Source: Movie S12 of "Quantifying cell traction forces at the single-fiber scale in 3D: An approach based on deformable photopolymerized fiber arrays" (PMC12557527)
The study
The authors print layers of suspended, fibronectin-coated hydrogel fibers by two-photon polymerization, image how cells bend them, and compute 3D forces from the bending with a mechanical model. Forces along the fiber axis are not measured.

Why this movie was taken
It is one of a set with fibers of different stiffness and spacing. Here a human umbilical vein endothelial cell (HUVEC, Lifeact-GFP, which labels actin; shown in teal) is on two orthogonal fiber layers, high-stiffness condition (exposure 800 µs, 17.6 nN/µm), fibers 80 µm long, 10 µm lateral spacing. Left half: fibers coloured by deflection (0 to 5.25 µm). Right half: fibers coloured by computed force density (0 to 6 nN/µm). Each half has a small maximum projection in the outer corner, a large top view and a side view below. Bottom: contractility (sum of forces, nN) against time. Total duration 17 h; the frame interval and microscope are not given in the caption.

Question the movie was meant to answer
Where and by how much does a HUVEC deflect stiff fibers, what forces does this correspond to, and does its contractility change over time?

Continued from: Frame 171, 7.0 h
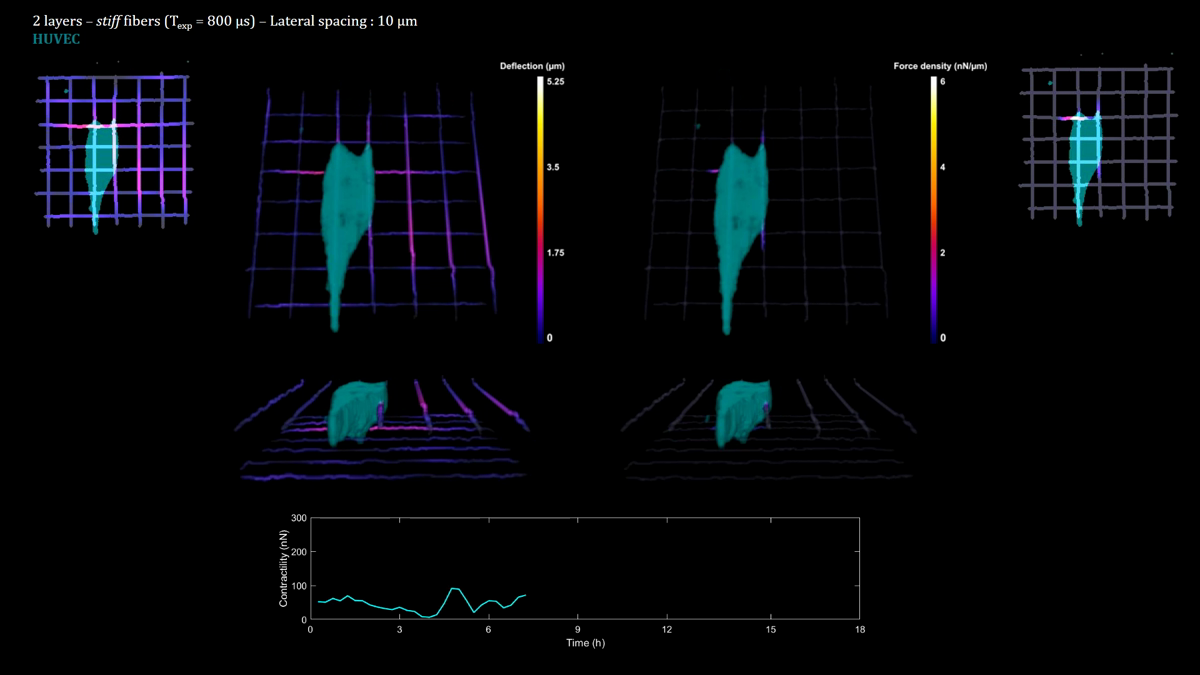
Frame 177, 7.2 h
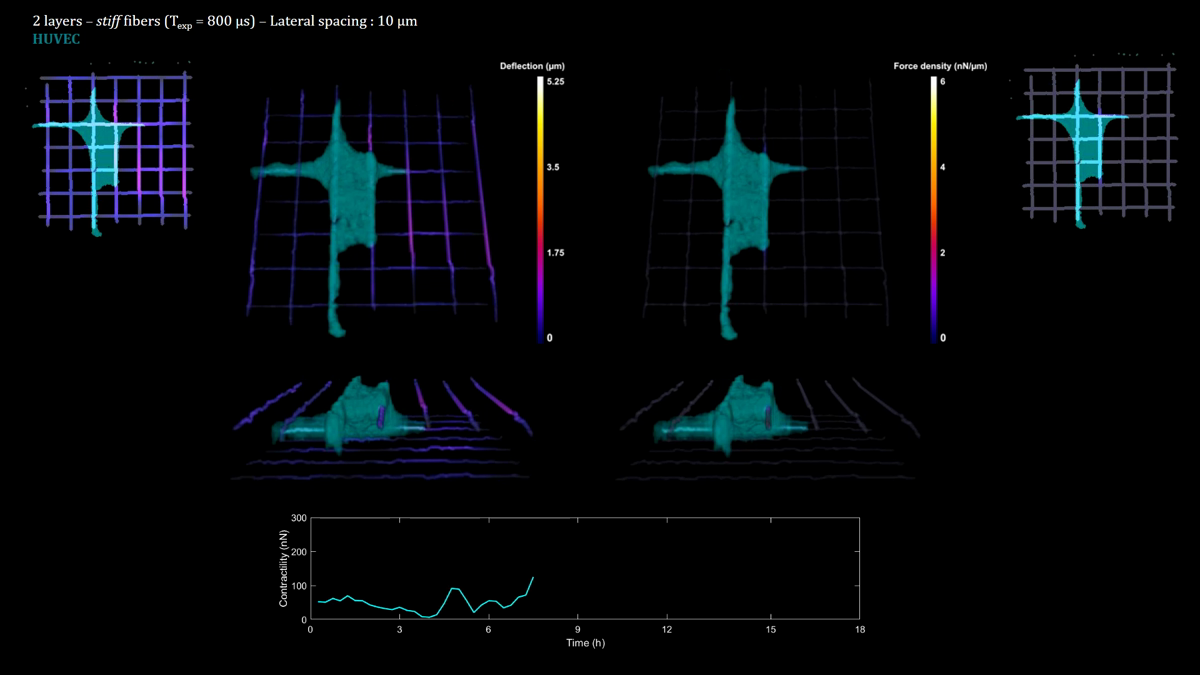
The endothelial cell has turned from a one-way spindle into a cross, gripping both fiber layers. Within about 15 minutes it sent two arms along the lower crossing fiber, about 25 µm one way and about 12 µm the other, plus a third about 15 µm past it on one upper rail. The old front tip held while its arm thinned. "Rear anchor" was thus too narrow: that fiber became a site of new protrusion, probably because adhesions there promoted local actin assembly. The inward-curving margins between arms suggest tension between anchors.

The cross pulls weakly on its fibers for all its reach. The rear anchor has unloaded and straightened, and no fiber carries more than about 1 nN/µm, even beneath the actin. The contractility plot jumps from about 70 to about 125 nN, the highest so far, but it blends neighbouring recording steps and does not match the force map of this moment. Probably the cell dropped its grip as it sent out arms, and the new contacts have not yet been loaded; lower myosin activity is also possible. Tension between opposite arms would lie along the fibers and go unmeasured.

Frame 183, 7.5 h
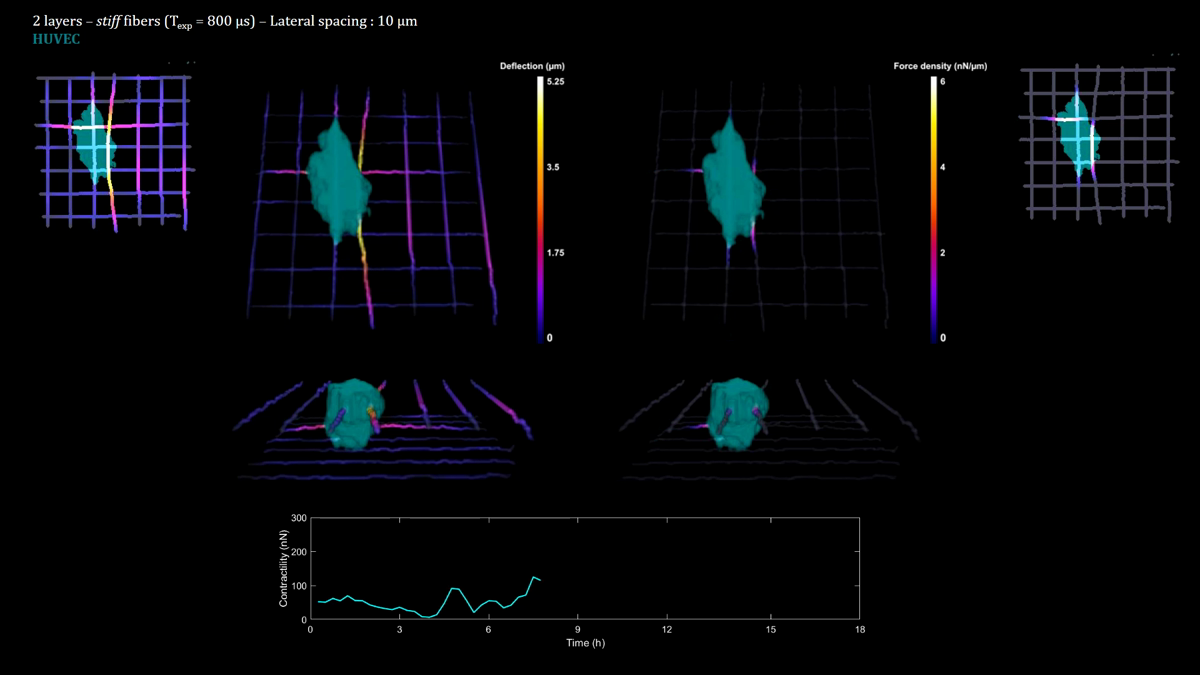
The endothelial cell has pulled in all the arms of its cross within one recording step, too fast to show which let go first, and now grips both fiber layers hard. It shortened from about 65 to 38 µm along the rails, lost both arms on the crossing fiber, and became a deep, ragged body.

Unlike most earlier collapses, losing the arms came with a surge of pull. One rail now bows inward toward its partner by roughly 4 µm. Its exposed stretch was nearly straight before, so this bend is new. The crossing fiber bends about 2 µm, and force peaks under and beside the body, apparently reaching the top of the scale beneath the actin. In the force map the total rises more than tenfold to the highest so far; the smoothed contractility plot, slipping from about 125 to 115 nN, hides this. Probably myosin II contracted the cell around central adhesions that held while the outer ones released, concentrating load on less fiber. The pull rose as contact shrank by about a third, so contact length does not set the force sum.

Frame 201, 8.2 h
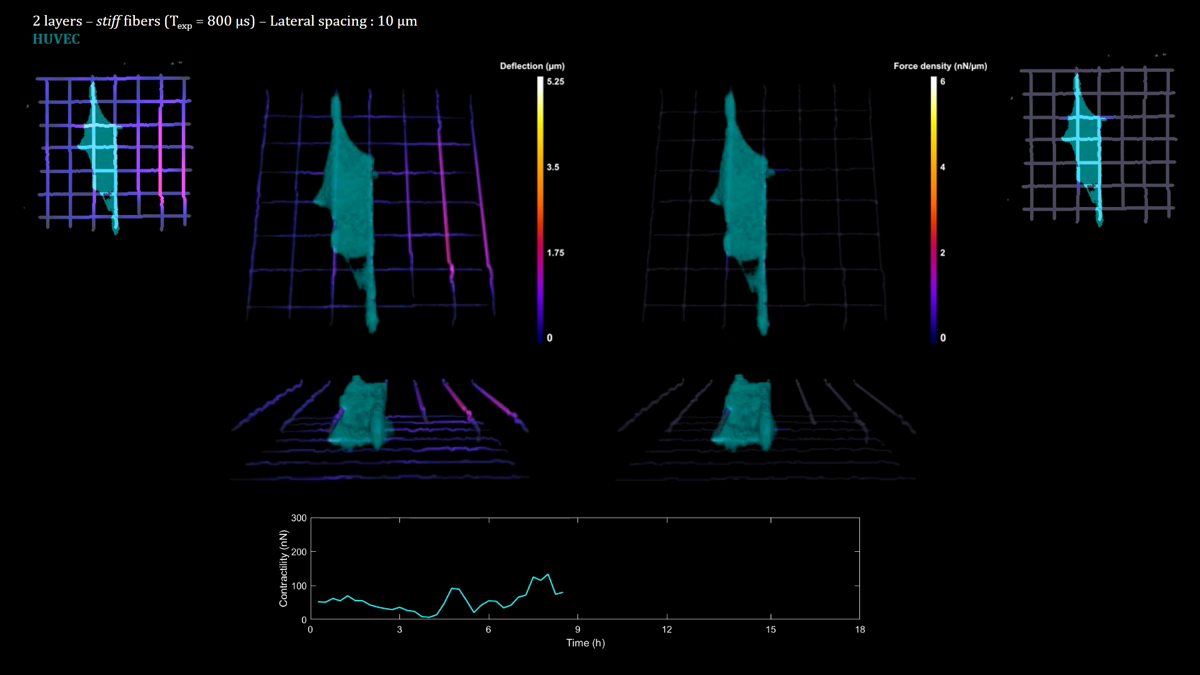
The endothelial cell has let go of its strong inward grip and re-spread, first in several directions and then along its two rails. Within about 15 minutes it sent an arm up one rail, lobes down both, and a sloping sheet about 20 µm sideways along two lower crossing fibers. The strongly bowed rail sprang back, and computed force fell to below about 1 nN/µm everywhere, beneath the new spread too. Probably the central adhesions released or myosin pull dropped as protrusion resumed. The contractility plot, which blends neighbouring steps, still reads just over 130 nN here.

The cell then extended a slender arm down the other rail while its flank sheet began to shorten. A little force returned to the crossing fiber beneath the sheet and to one rail, and faded again once the sheet had withdrawn, so the sheet was probably a modest anchor.

Now arms on opposite rails point opposite ways, the cell having spanned 65–70 µm, nearly the whole visible length of the rails and its longest reach so far. There is little visible bending and the plot holds near 80 nN, so greater spread does not bring more sideways pull. Tension between those distant ends would lie largely along the rails and go unmeasured.

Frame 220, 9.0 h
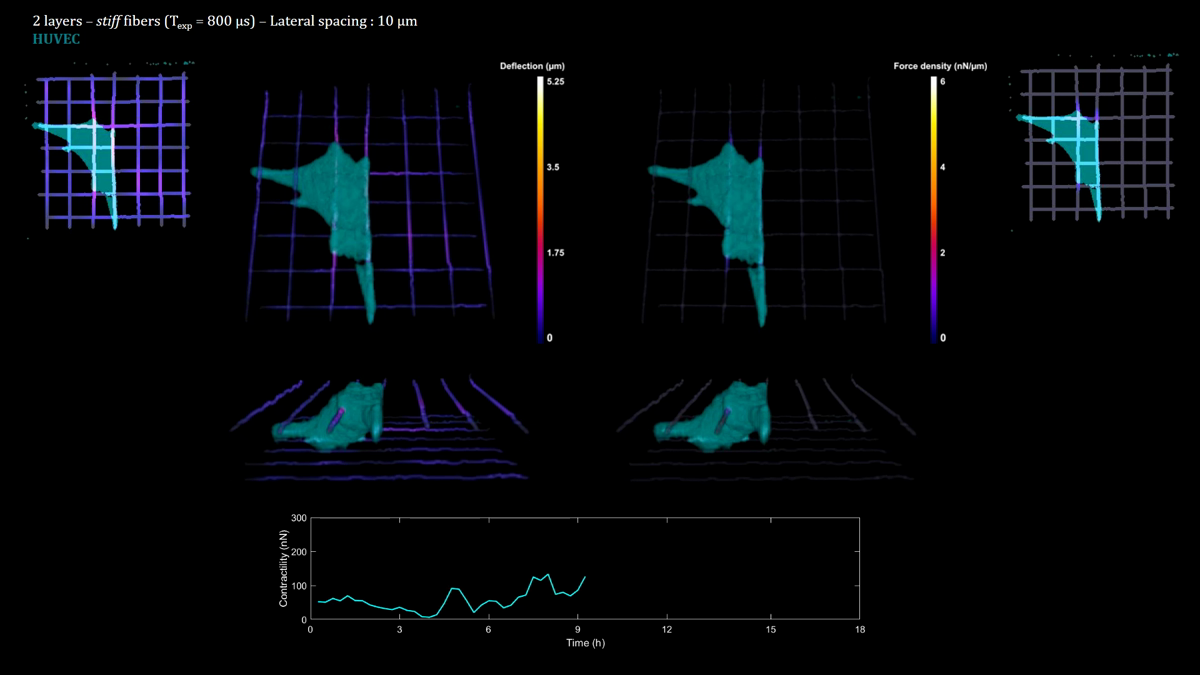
The endothelial cell has swapped one of its rail arms for a sideways anchor without pulling much harder on the fibers. It first sent a slender arm along a lower crossing fiber, about 25 µm beyond the nearer rail, while both rail arms held. That arm then shortened to a point as another started on the next crossing fiber. The new one reached a similar length while the upper rail arm withdrew by roughly 20 µm in total. The arm at the opposite end stayed put.

The contractility plot climbs from about 70 to about 125 nN, but it blends neighbouring steps, and the force map does not follow it: force stays below about 1 nN/µm on every fiber, beneath the actin as well. Both rails bend by only about 1–2 µm. Probably the cell is exchanging contacts at low sideways tension, and the new arm is not yet a strong anchor. Myosin tension along the arms would lie mainly along their own fibers, where it is not measured.

The outer fibers' bends have faded without any contact, again pointing away from this cell's pull.

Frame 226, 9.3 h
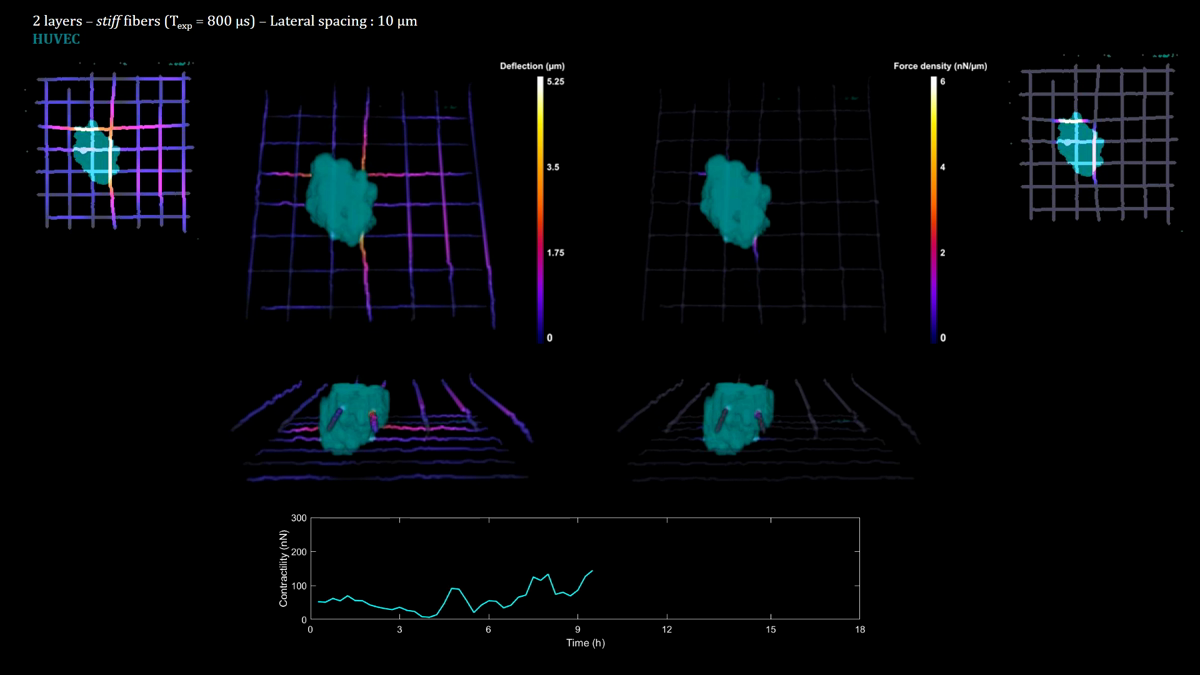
The endothelial cell has drawn in its sideways anchor and both rail extensions within one recording step, and its pull has risen about fourfold in the force map. It shortened from about 50 to 28 µm along the rails, becoming a thick, lumpy body about 20 µm wide that still engages both fiber layers. The smoothed contractility plot reaches about 145 nN, its highest so far, though at this moment the computed force is somewhat below that of the contraction near 7.5 h.

The rail the long arm left now bends inward by about 3 µm at the cell margin, and an upper crossing fiber bends by over 2 µm. Exposed force stays below about 2 nN/µm; beneath the actin it appears to reach the top of the scale on the crossing fiber and about 2 nN/µm on the rail. As near 7.5 h, myosin II probably pulled inward on central adhesions that held while the distal ones released. The small surface lobes may be blebs from high cortical tension, though resolution leaves this open.

The pull rose as the sideways arm disappeared, so that arm was not its source; contraction against central grips on both layers is likelier.

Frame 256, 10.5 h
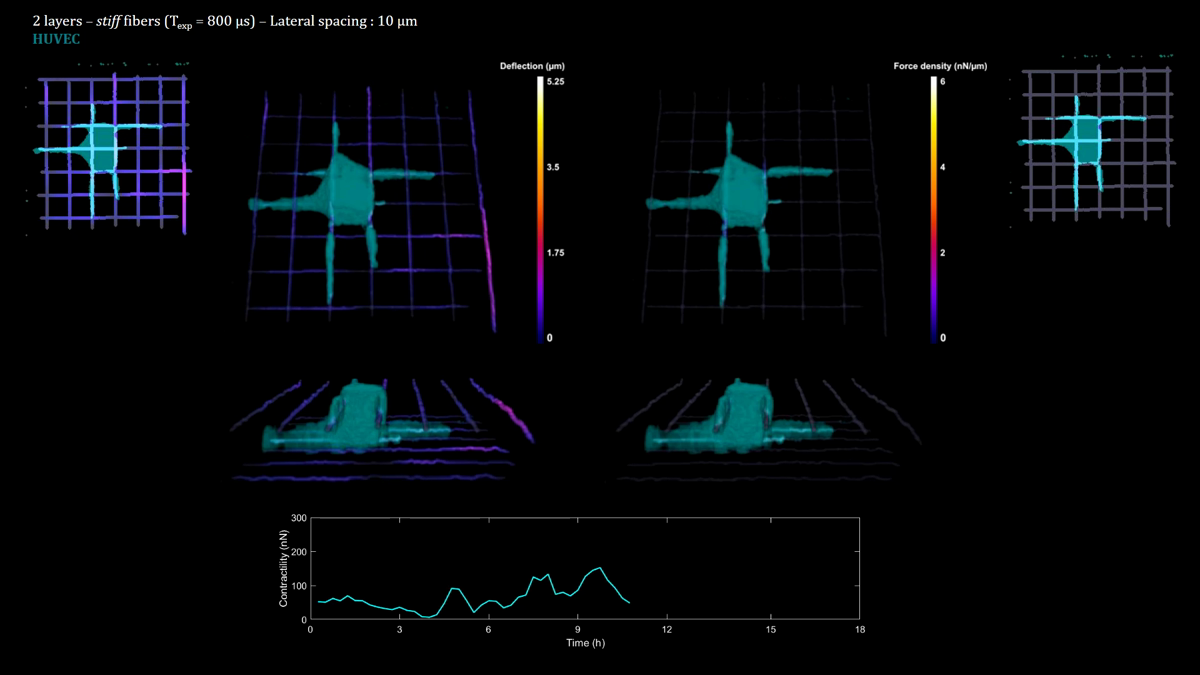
The endothelial cell relaxed before it re-spread, so losing pull and changing shape were separate steps. While it stayed compact, the smoothed contractility plot peaked near 150 nN, then fell over about 45 minutes to roughly 65 nN; the force map declined steadily over the same period. The inward-bowed rail largely unloaded first, while the upper crossing fiber stayed loaded longer. Probably myosin activity declined or adhesions let go progressively, and a steady decline without loss of spread favours the former slightly. The lumpy surface smoothed only as pull fell, which fits blebs driven by cortical tension but does not prove it.

Within the next 15 minutes or so, the cell sent actin-rich arms along both rails and two crossing fibers, spanning 50 µm or more in both directions. Contractility slipped further to about 50 nN. The earlier cross near 7.2 h also read weakly in the force map, so many contacts do not by themselves make a strong sideways pull. Low tension may have eased protrusion, with new adhesions still immature. The body remains single, with no division visible.

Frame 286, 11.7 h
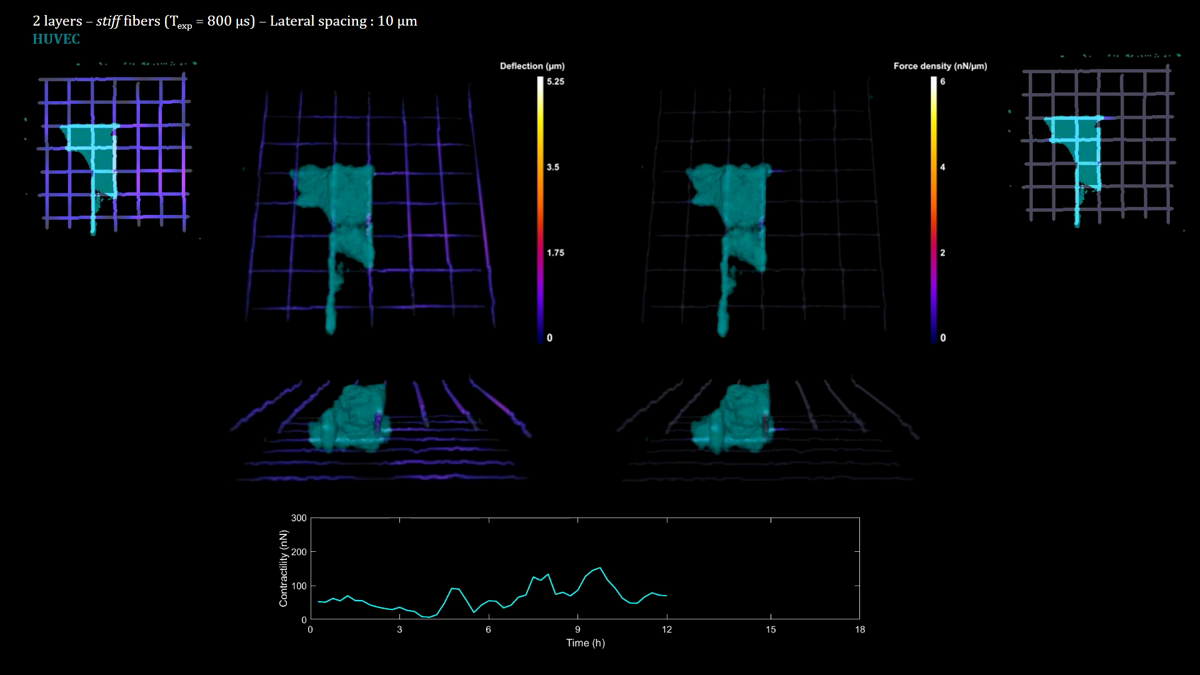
The endothelial cell has reduced its cross to a body biased toward one end of its rails, with a single long arm and a blunt side lobe. It withdrew its upper rail arm while both lower arms lengthened, and a perforated sheet grew between them. Probably actin assembly filled the gap once both rails offered anchorage. The crossing-fiber arms turned over and shortened, cutting sideways span from about 55–60 to 27 µm; then one lower arm withdrew about 15 µm as its partner held.

The smoothed contractility plot rose from about 50 to 80 nN while both lower arms were engaged, then eased to about 70 nN, so some force returned despite the narrowing, plausibly as adhesions matured or myosin pull increased. At the cell's upper edge, one crossing fiber briefly bent by about 2 µm and carried the largest load, then sprang back as the lower arm withdrew. Computed force then dropped on all fibers, so the load was released rather than passed to other contacts, and that fiber probably served as a transient anchor. No division is visible.

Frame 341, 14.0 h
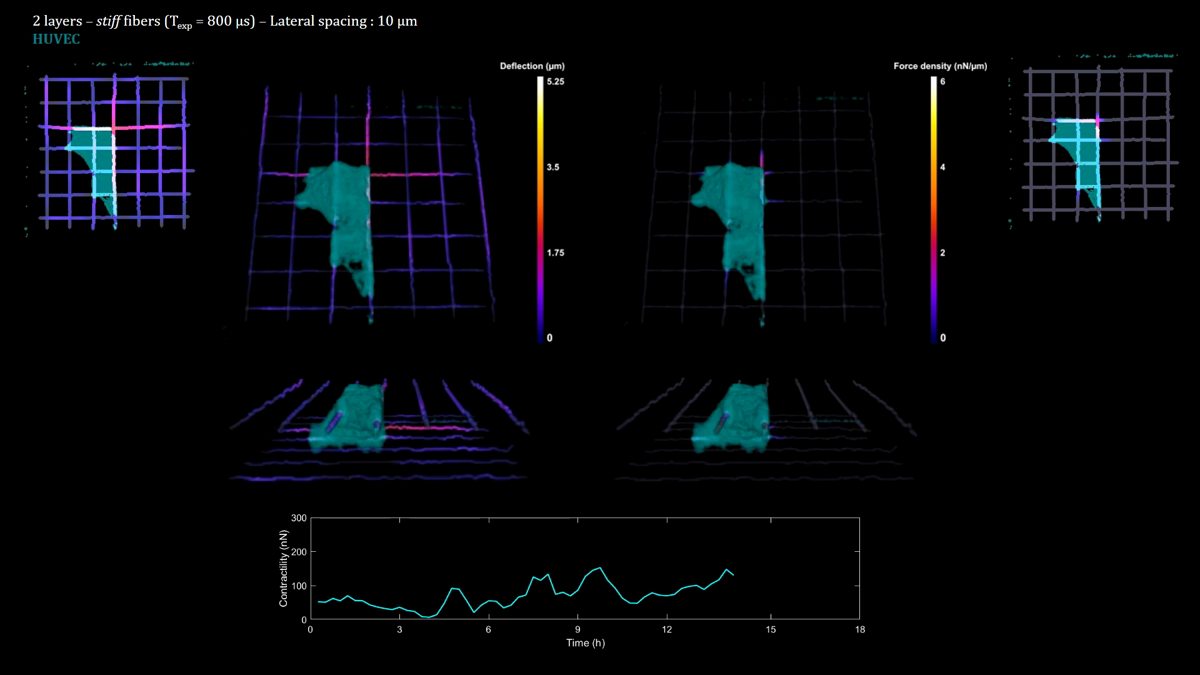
The endothelial cell has kept its body in place while exchanging its outer arms, and its measured pull has nearly doubled. It twice sent an arm along the upper crossing fiber, about 20 µm out, and drew it back. It also withdrew the long lower arm from one rail, then built a new one on the other. This began as a seemingly separate actin patch and became joined by strands, then a perforated sheet, so a thin link again fits better than a fragment.

The smoothed contractility plot climbed from about 70 nN, peaked near 145 nN, and is now about 130 nN. The force map shows a less even course: weak pull as the new patch appeared near 13.3 h, then a jump once the new lower arm was joined to the body, and steady force since. Both fibers at the upper corner bend by roughly 2 µm beyond the cell, with force near 2 nN/µm on the rail margin. Their perpendicular directions report pull along two axes, so stronger myosin tension through persistent central adhesions is likelier than simple redirection. Repeated loading of the upper crossing fiber makes it a recurrent anchor, rather than the transient one suggested earlier.

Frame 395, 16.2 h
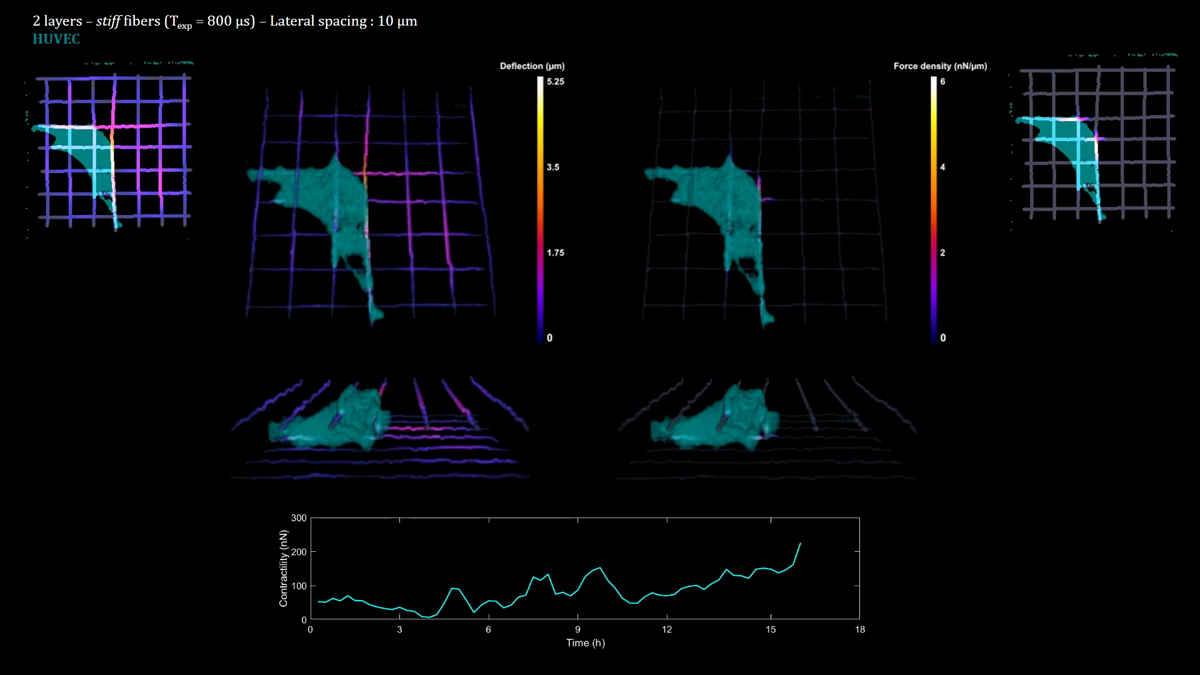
The endothelial cell has stretched into a curved L along both fiber directions while keeping a firm, modestly stronger grip. It first sent an arm along the upper crossing fiber while the lower arm withdrew. The side arm then broadened into a sheet on two crossing fibers, extending the cell's width from about 24 to 39 µm. The lower rail arm regrew, with a separate-looking actin patch at its end again becoming joined to the body.

In the force map, pull dipped, then rose to about 40% above its level at 14.0 h, and the last two steps differ little. The contractility plot dips to about 120 nN, holds near 150 nN, then jumps from about 160 to 225 nN in the last step; because it blends neighbouring steps, that jump cannot be assigned to this L shape. The cell's outer corner has gradually drawn back from the rail–crossing-fiber junction, leaving an exposed rail segment bent by roughly 3 µm, as it already was one step earlier. Probably myosin II pulls diagonally between the two arms, loading each layer across its fibers. The second-half rise also argues against lasting exhaustion of contractility.

